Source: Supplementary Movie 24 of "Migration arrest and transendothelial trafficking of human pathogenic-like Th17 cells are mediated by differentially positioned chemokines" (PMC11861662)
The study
The authors sort subgroups of human blood CD4+ T cells by their chemokine receptors, perfuse them over cultured endothelial monolayers in flow chambers, and test how chemokines and their receptors affect the T cells' interactions with the endothelium.

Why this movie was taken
It is the control for an experiment in which the endothelial cells are made to express an engineered chemokine. Here human umbilical vein endothelial cells (HUVECs) were transduced with control lentivirus, sorted as GFP-positive, plated at confluence on fibronectin and activated with TNF-α. The perfused cells are CCR6+(high)CCR2+ CD4+ T cells from a healthy donor; no receptor blocker is listed for this movie. Single panel, greyscale DIC, 20x objective; no fluorescent marker is shown. The protocol uses shear stress of 0.75 dyne/cm² for 4 min, then 3 dyne/cm² for 16 min, at 37 °C. The printed clock runs from 0 to about 20 min; the 99 frames of this file are therefore about 12 s apart (acquired at 4 per second). Flow direction is not stated. Scale bar 50 µm.

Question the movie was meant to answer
How do these T cells behave on a control-transduced endothelial monolayer under flow, and what becomes of individual T cells over time?

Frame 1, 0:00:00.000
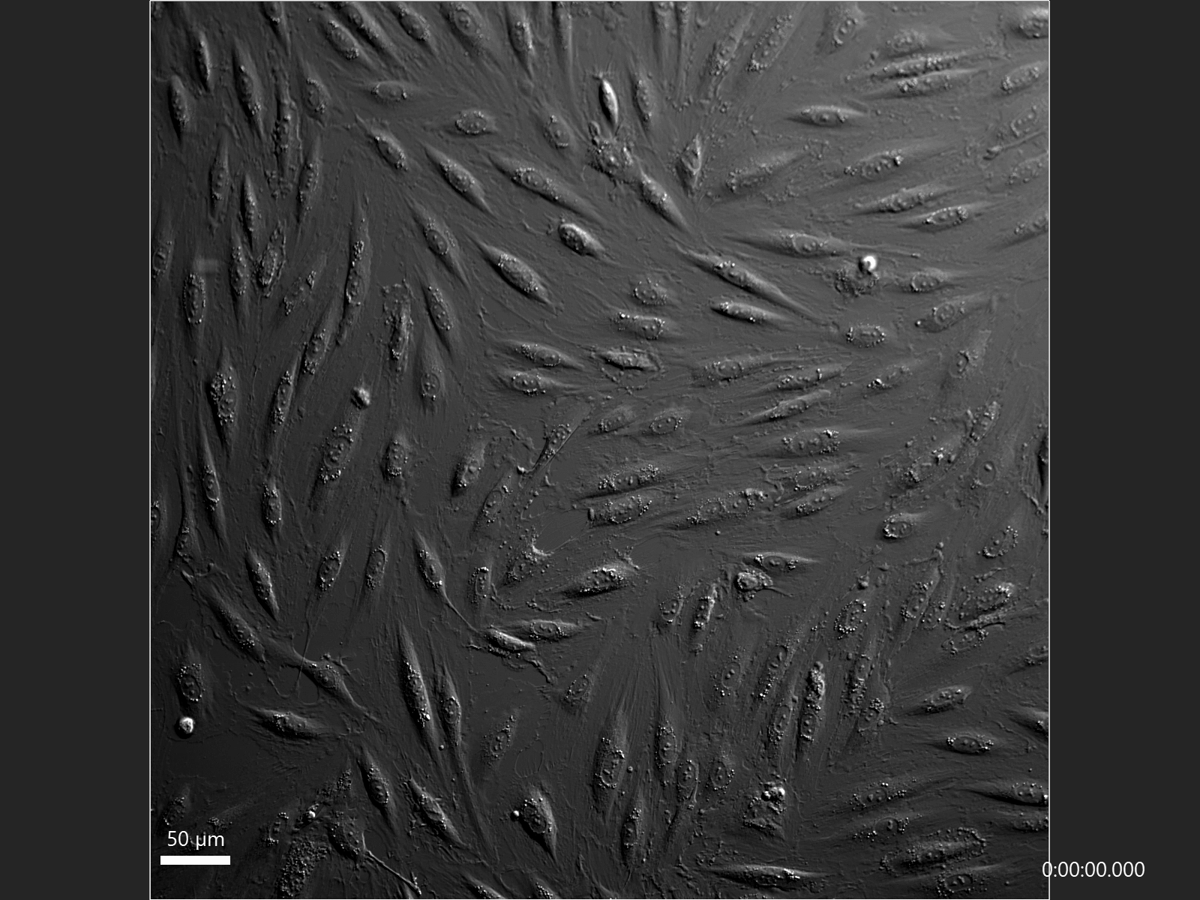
The endothelial monolayer is in place and primed, but T cells have hardly begun to engage it. These HUVECs stand in for the wall of an inflamed venule. TNF-α is known to make them display E-selectin, VCAM-1 and ICAM-1 and to produce chemokines of their own. Passing CD4+ T cells normally tether and roll on selectins and VCAM-1, then arrest when chemokines held on the endothelial surface signal through their receptors and activate integrins. Arrested cells flatten, polarise, crawl and may cross beneath the endothelium, while weakly bound ones detach. Because these HUVECs carry only control lentivirus, the movie will show how far CCR6+CCR2+ T cells get with whatever the activated endothelium supplies itself, first at low shear, then at fourfold higher shear.

For now, spindle-shaped endothelial cells lie in locally aligned swirls, typical of TNF-activated HUVECs; the swirls differ in direction, so flow has not imposed a common axis. Raised nuclei with nucleoli and granules stand out, whereas the thin, spread margins give little DIC contrast, so junctions and small gaps cannot be judged. A few round, refractile bodies sit on the layer; they could be early T cells or dying endothelial cells, and only their later behaviour will tell. No flattened, polarised T cell is evident.

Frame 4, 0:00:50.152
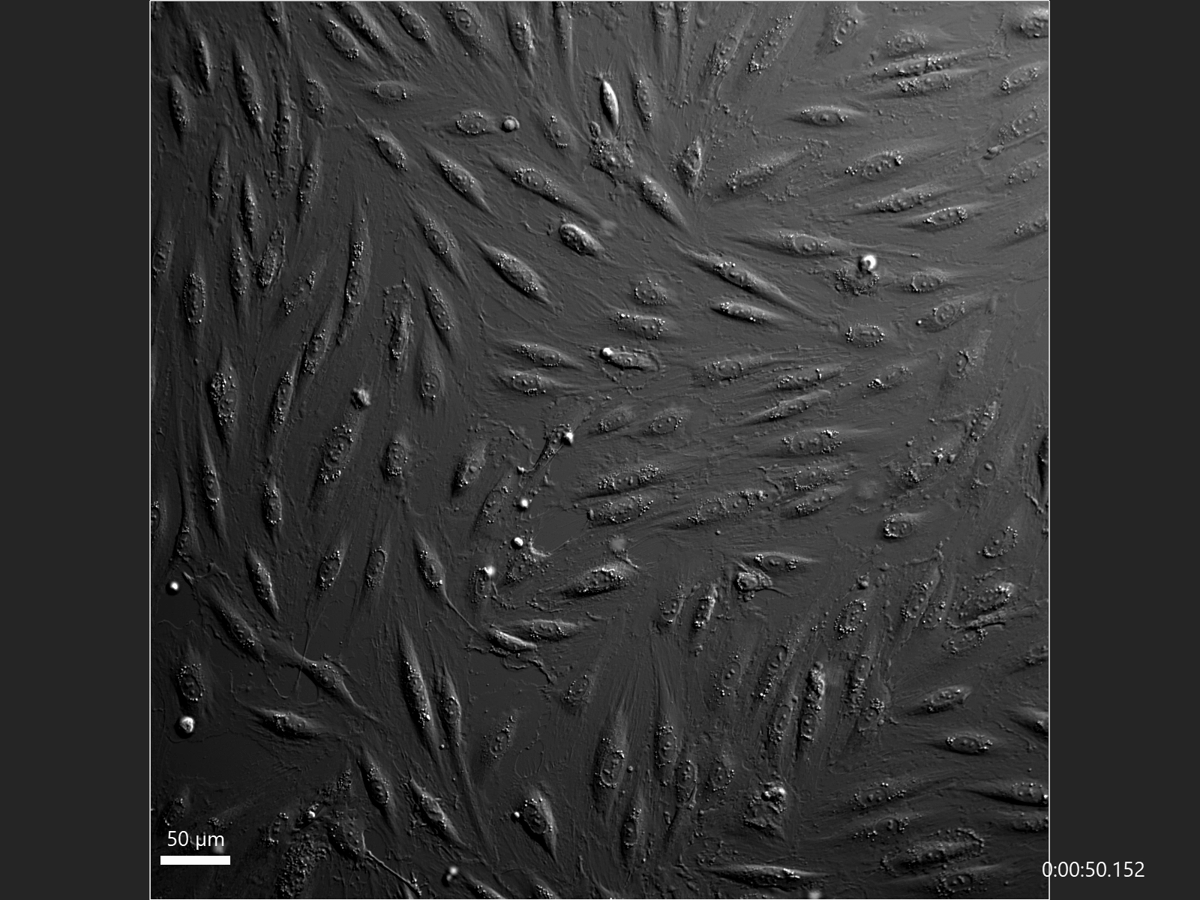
T cells have begun tethering to the inflamed endothelium, and some hold firmly within seconds. One small, round cell beside an endothelial nucleus and another in the rough-surfaced central patch are present by 17 s and keep their places to 50 s; a third stops by 33 s. Holding still against flow fits arrest, probably through α4β1 or LFA-1 integrins activated by the HUVECs' own chemokines, though selectin or VCAM-1 tethers alone could hold a cell this briefly at low shear. Another cell, seen at 33 s, is gone from its place by 50 s, so it rolled on or detached.

Several more have just arrived, some clustered in the central patch. That endothelium may be more adhesive, or bound T cells may help catch others. Blurred cells show that more are passing above the monolayer. All bound T cells are still roundish, with no clear spreading.

The round bodies present from the start have not moved, so their identity remains open.

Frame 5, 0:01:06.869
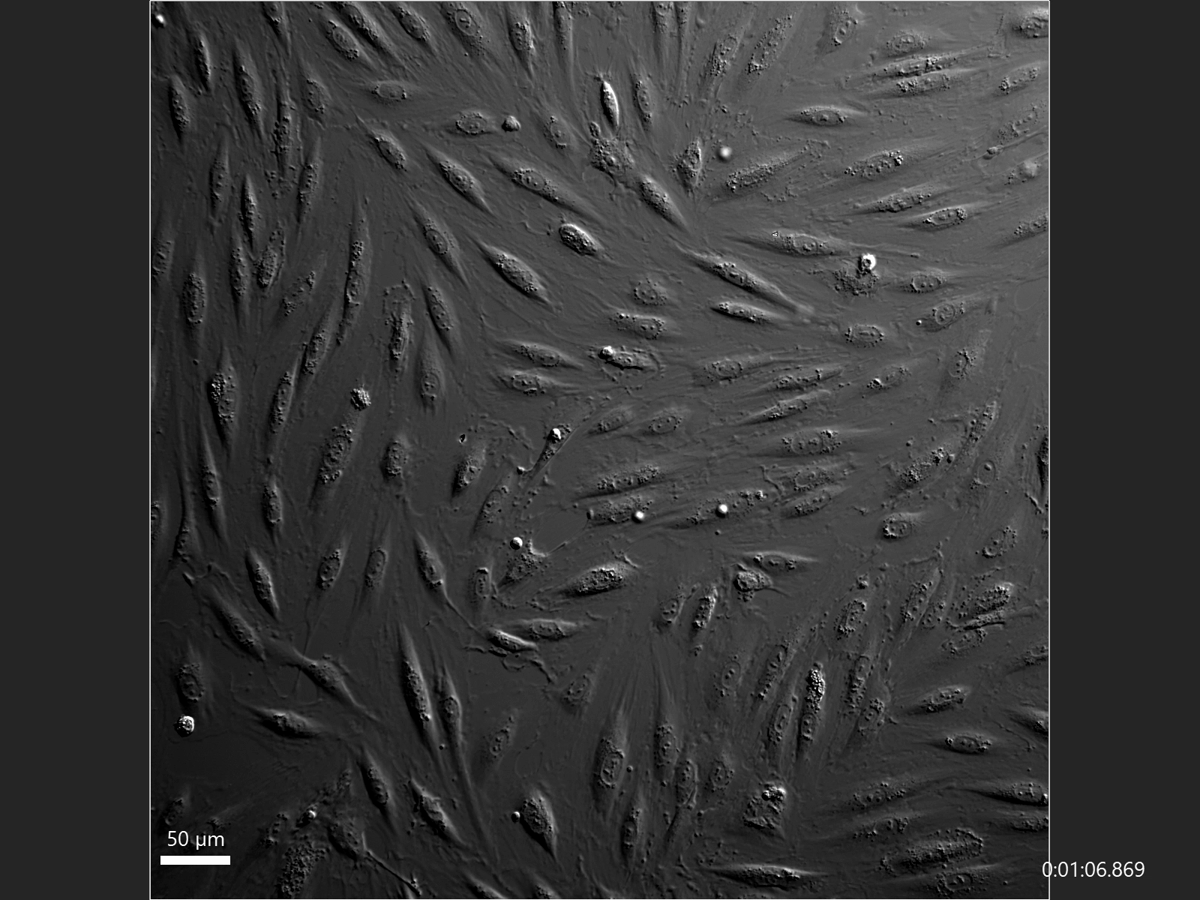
T cells are turning over quickly on the endothelium, so many of these first contacts are still reversible. Of the four bound in the central patch at 50 s, two have left their places, as has one beside the layer's left edge. Two new cells now sit over neighbouring endothelial cells beyond the patch. They are probably fresh arrivals: to be the departed cells they would have had to roll opposite to the direction in which T cells roll in companion movies of this study. Such short stays fit selectin or VCAM-1 tethers that let go before chemokine signals have strengthened integrin binding. The losses also weaken the idea that the patch is especially retentive.

A minority hold. One patch cell has not moved, and the one beside an endothelial nucleus is now less evenly round, perhaps beginning to spread, although sharper focus could contribute. Another, on a thin endothelial process, appears about 9 µm away. If it is the same cell, that is fast for crawling and suggests slow rolling or a slip before re-arrest.

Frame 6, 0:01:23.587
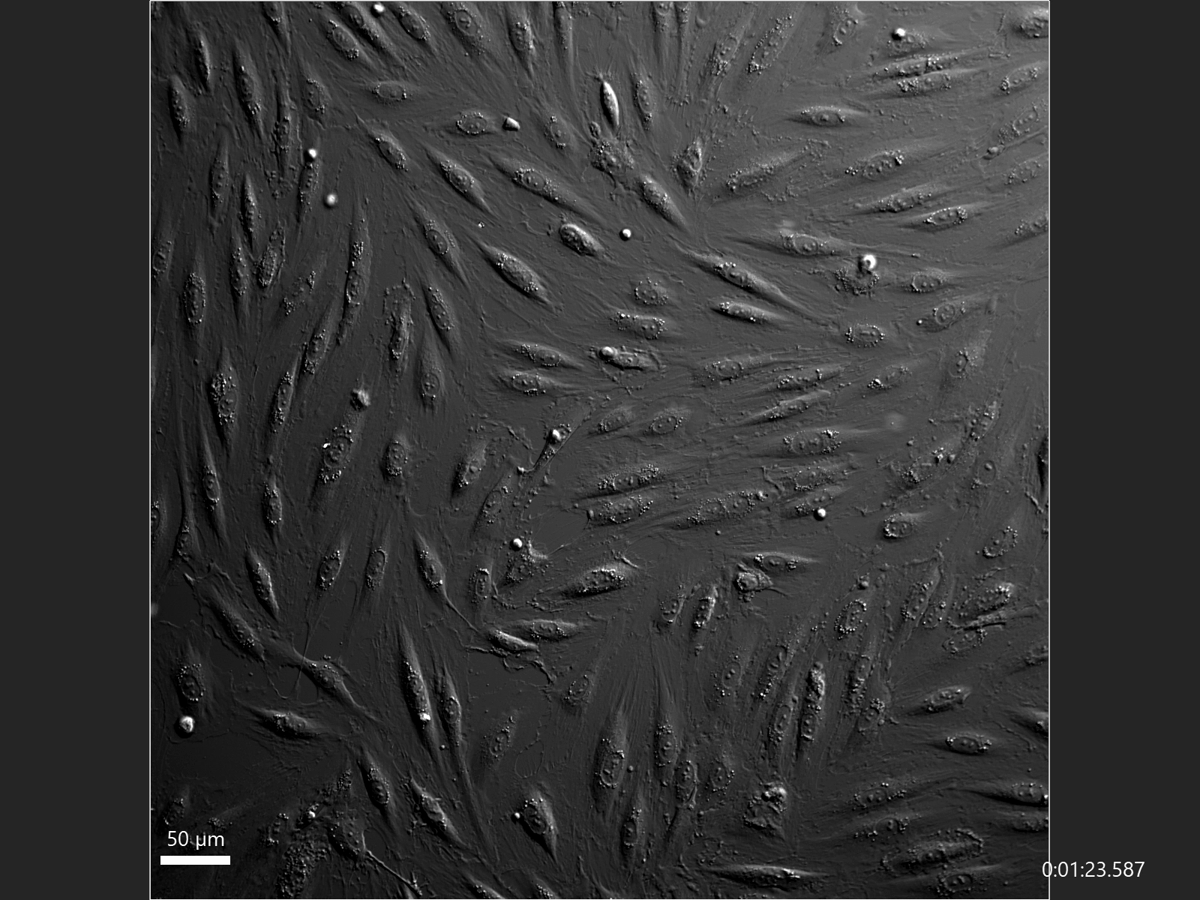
The T cells are sorting into a mobile majority and a small arrested minority. Both cells that sat beyond the central patch at 1:07 have left their places within 17 s, and one bound cell now lies farther out on the same side, about 70 µm from the nearer vacated site. Reaching it by rolling would mean moving opposite to the direction in which T cells roll in companion movies of this study, so detachment followed by a fresh capture is the better explanation.

New round cells have landed across other swirls, so capture is widespread rather than confined to the patch.

Four cells stay put: two beside endothelial nuclei, the remaining patch cell and the one on the thin process. The last has held since its apparent 9 µm shift, which fits a slip followed by re-arrest. Integrin strengthening is the likely reason, presumably triggered by native endothelial chemokines. None is clearly flattened or polarised yet.

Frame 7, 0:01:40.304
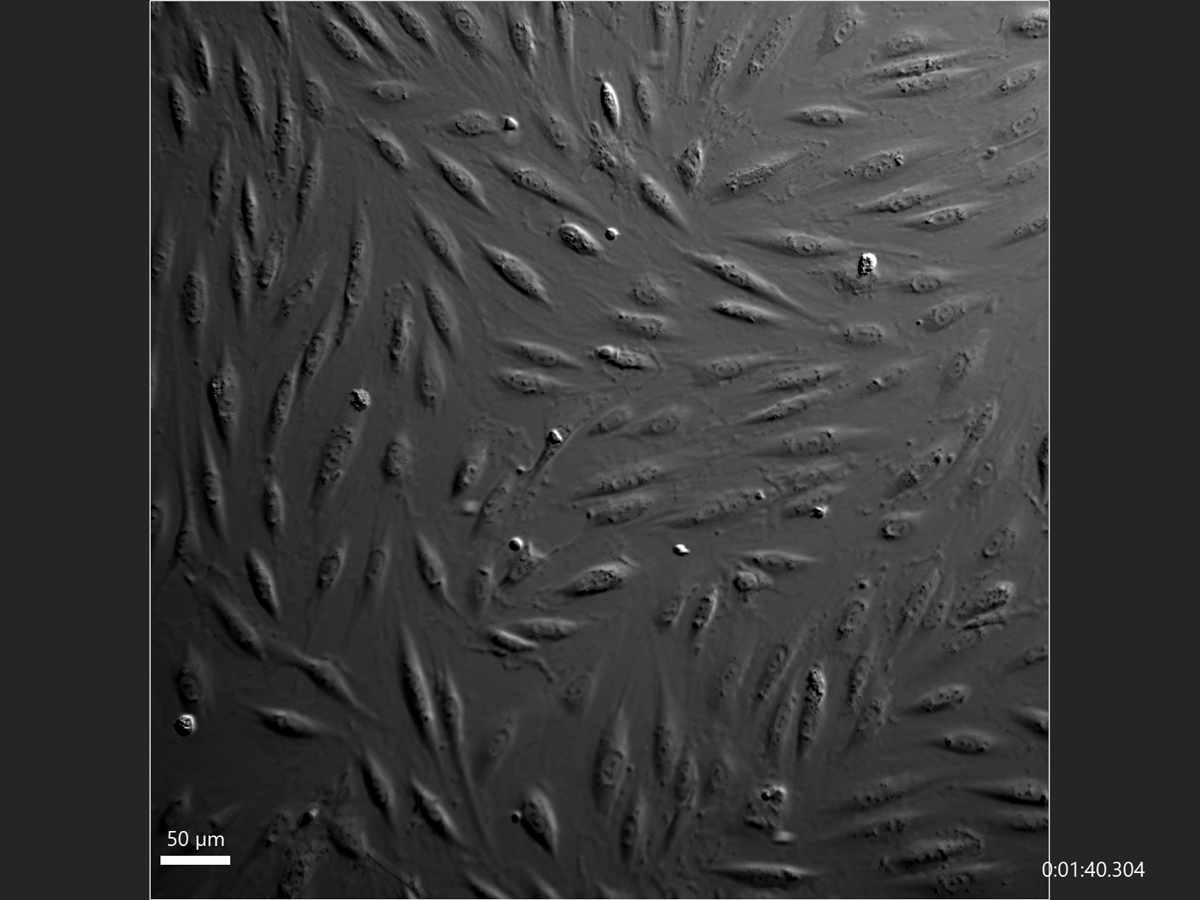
T-cell engagement is still mostly reversible, with losses again outnumbering new captures. At least four cells that were bound at 1:23 have left their sites, including both on the spindle-cell swirl left of the central patch. Selectin- or VCAM-1-supported tethers probably broke or passed into rolling before integrins could strengthen.

A cell near an upper endothelial nucleus now lies about 10 µm away. If it is the same cell, slow rolling or slip and re-arrest is more likely than crawling. Blurred passing cells are stretched along roughly this axis, suggesting drag along the flow. A new bright, pointed cell beyond the patch is stretched the same way, so motion blur or rolling explains it better than polarisation.

The patch cell and the thin-process cell still hold. The nucleus-associated cell looks lower, but focus has shifted, so spreading remains unproven. One immobile round body now shows a knobbly surface, fitting a dying endothelial cell better than a T cell.

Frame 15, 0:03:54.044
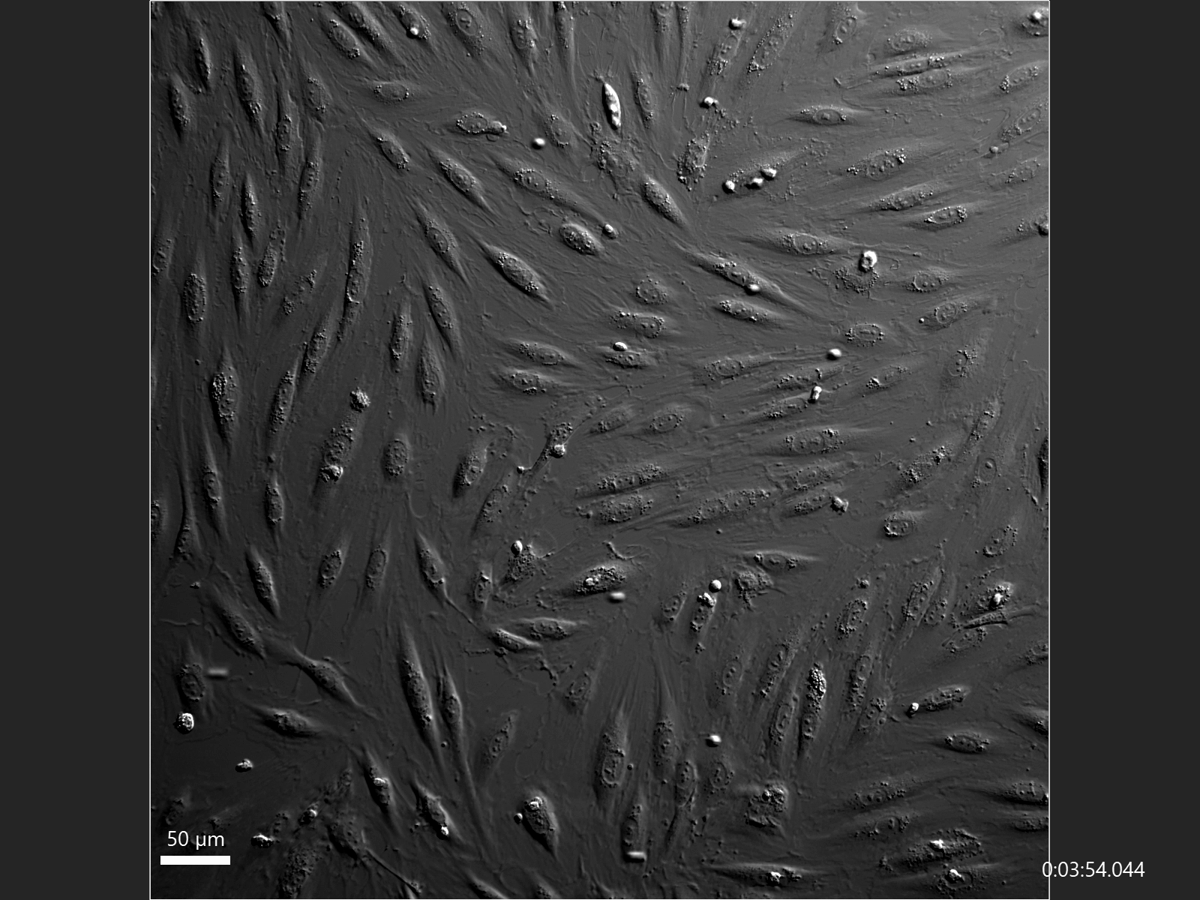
T-cell capture now outpaces loss, and firmly arrested cells are building up before the scheduled shear step at 4 min. Roughly two dozen more bound cells dot the monolayer than at 1:40. Greater delivery may explain much of this, since more blurred passing cells appear from about 2:47. Retention contributes too: several cells captured by 2:30 or 2:47 still hold, and one landing site right of the upper swirl has grown from one cell at 1:57 to a row of three or so, as if bound cells or that endothelium favour further arrest. Others, including a group low in the field at 3:37, left within 17 s.

Some arrested cells are probably progressing to spreading. One that landed on an endothelial nucleus by 1:57 has lost much of its round relief, though sharper focus contributes and crossing cannot be claimed. The thin-process cell has shifted about 9 µm in 2 min, a pace that fits integrin-dependent crawling. The old patch cell still holds.

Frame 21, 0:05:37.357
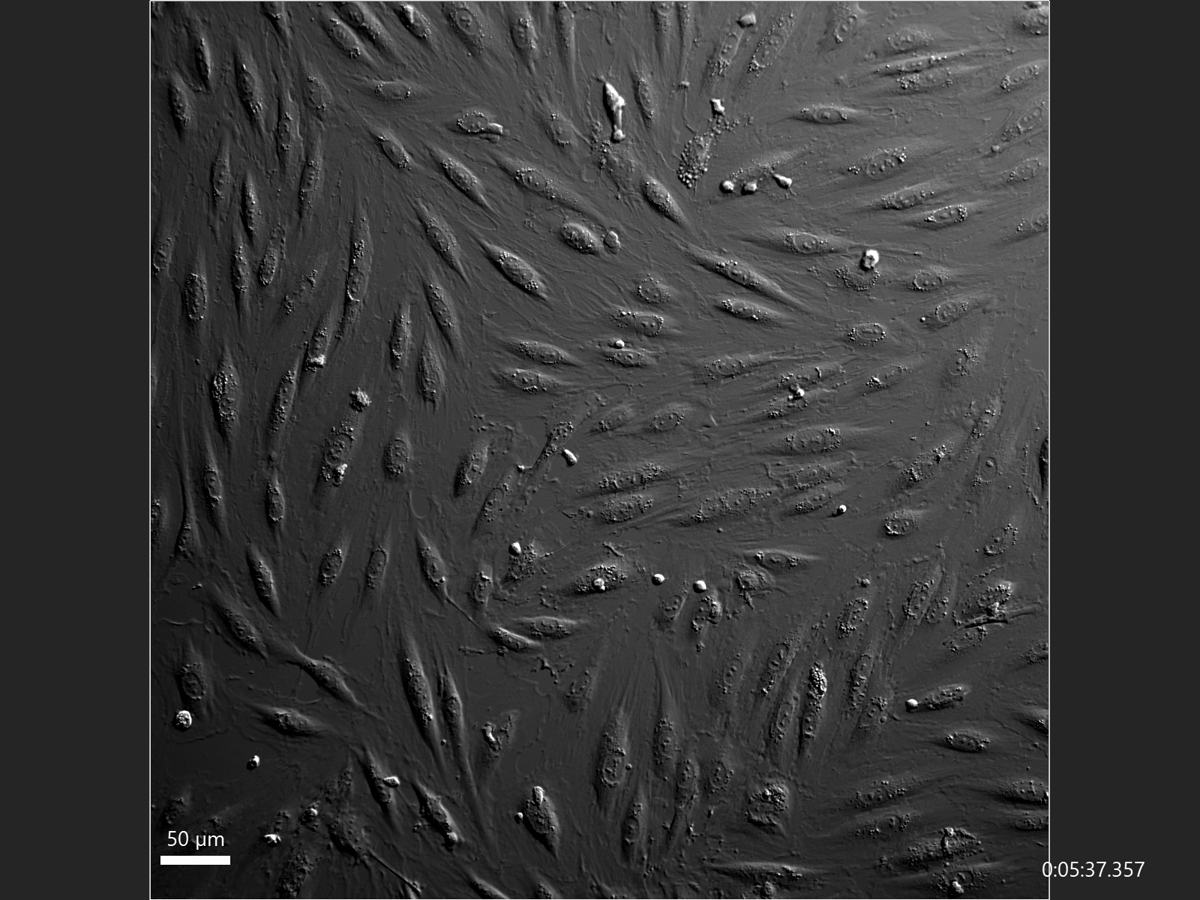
T cells that had already arrested withstand the scheduled rise to 3 dyne/cm² and begin to polarise and crawl, while the supply of new cells stops. Six round cells seen at 3:54 are gone by 4:11, but all had only just appeared there, so they look like ordinary brief tethers or cells rolling past. The more than two dozen that had held for at least 17 s keep their places, as expected once integrins are strengthened. Blurred passing cells vanish from 4:11. T cells were probably perfused only for the first 4 min, as in a closely similar protocol (PMC5869018), although faster cells would also be harder to see. A few cells landing by 4:11–4:28 still hold.

The cell on the thin process elongates and creeps about 9 µm, while one over the right-hand swirl becomes irregular and moves about 12 µm the opposite way. Their slow, opposed paths, near 5–7 µm/min, argue for active crawling, probably by LFA-1 on ICAM-1, rather than drag. In the row of three, the outermost cell has elongated and separated.

The cell beside an upper-swirl nucleus has widened and lost relief, fitting spreading; a position beneath the endothelium is possible but unproven. The old patch cell remains round and stationary, so arrest does not promptly lead to crawling.

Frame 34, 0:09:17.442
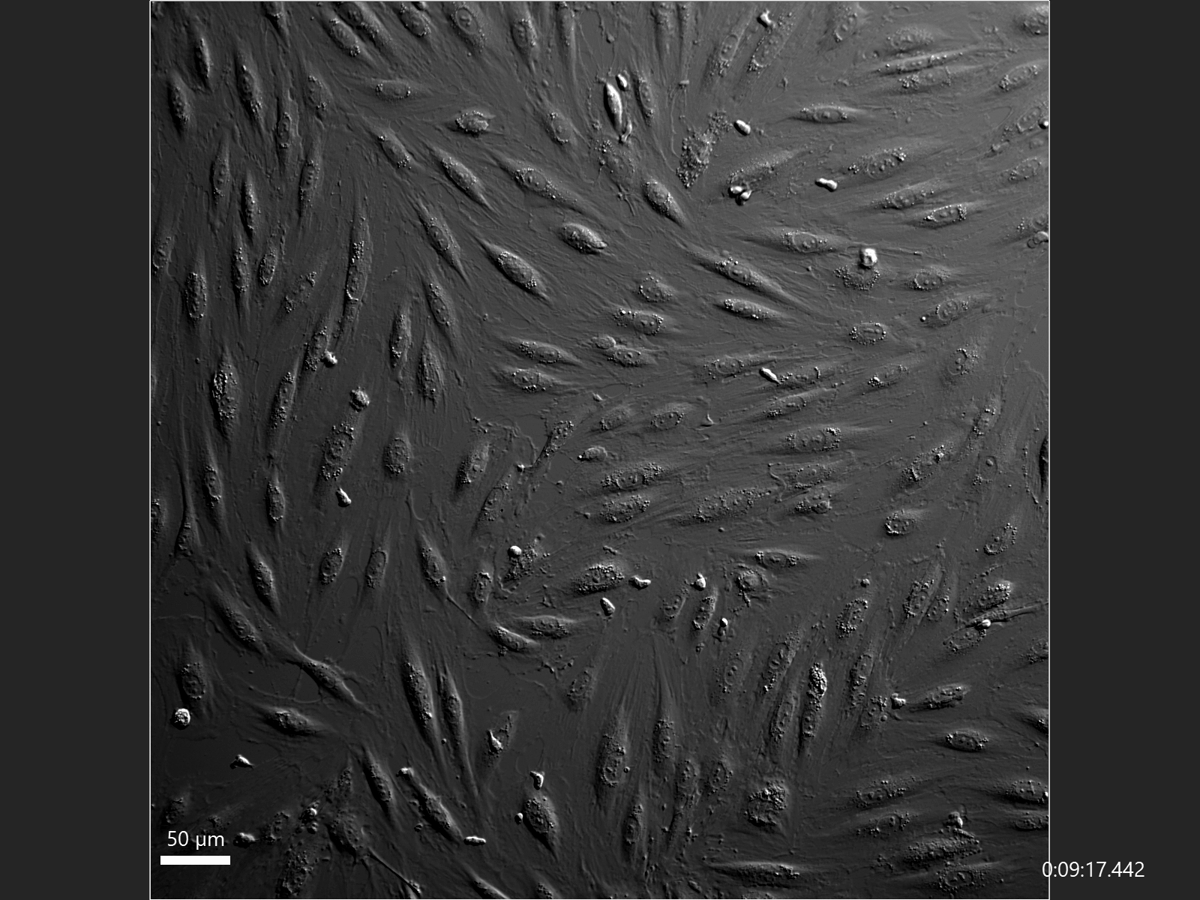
The arrested T cells have now moved as a group from holding to crawling, and some are probably crossing the endothelium. They elongate and travel in differing directions under high shear. The right-hand-swirl cell covers about 23 µm one way, while the outermost cell of the former row goes about 32 µm the other way, at 6–9 µm/min, which fits integrin-driven, actin-based crawling rather than drag. Another leaves the endothelial nucleus it sat on. Detachment and new capture are both now rare.

Three cells lose their bright relief: one beside a central nucleus by 7:21, then the thin-process cell and one in the right-centre by 8:12. Neighbouring T cells stay bright, so focus is not the cause. The thin-process cell persists as a smooth, flat body, as expected if it slipped beneath the HUVECs; extreme flattening on top could look similar. The low-relief cell beside the upper-swirl nucleus shrinks from view, perhaps under that nucleus or elsewhere. Thus control endothelium probably supports diapedesis without added chemokine.

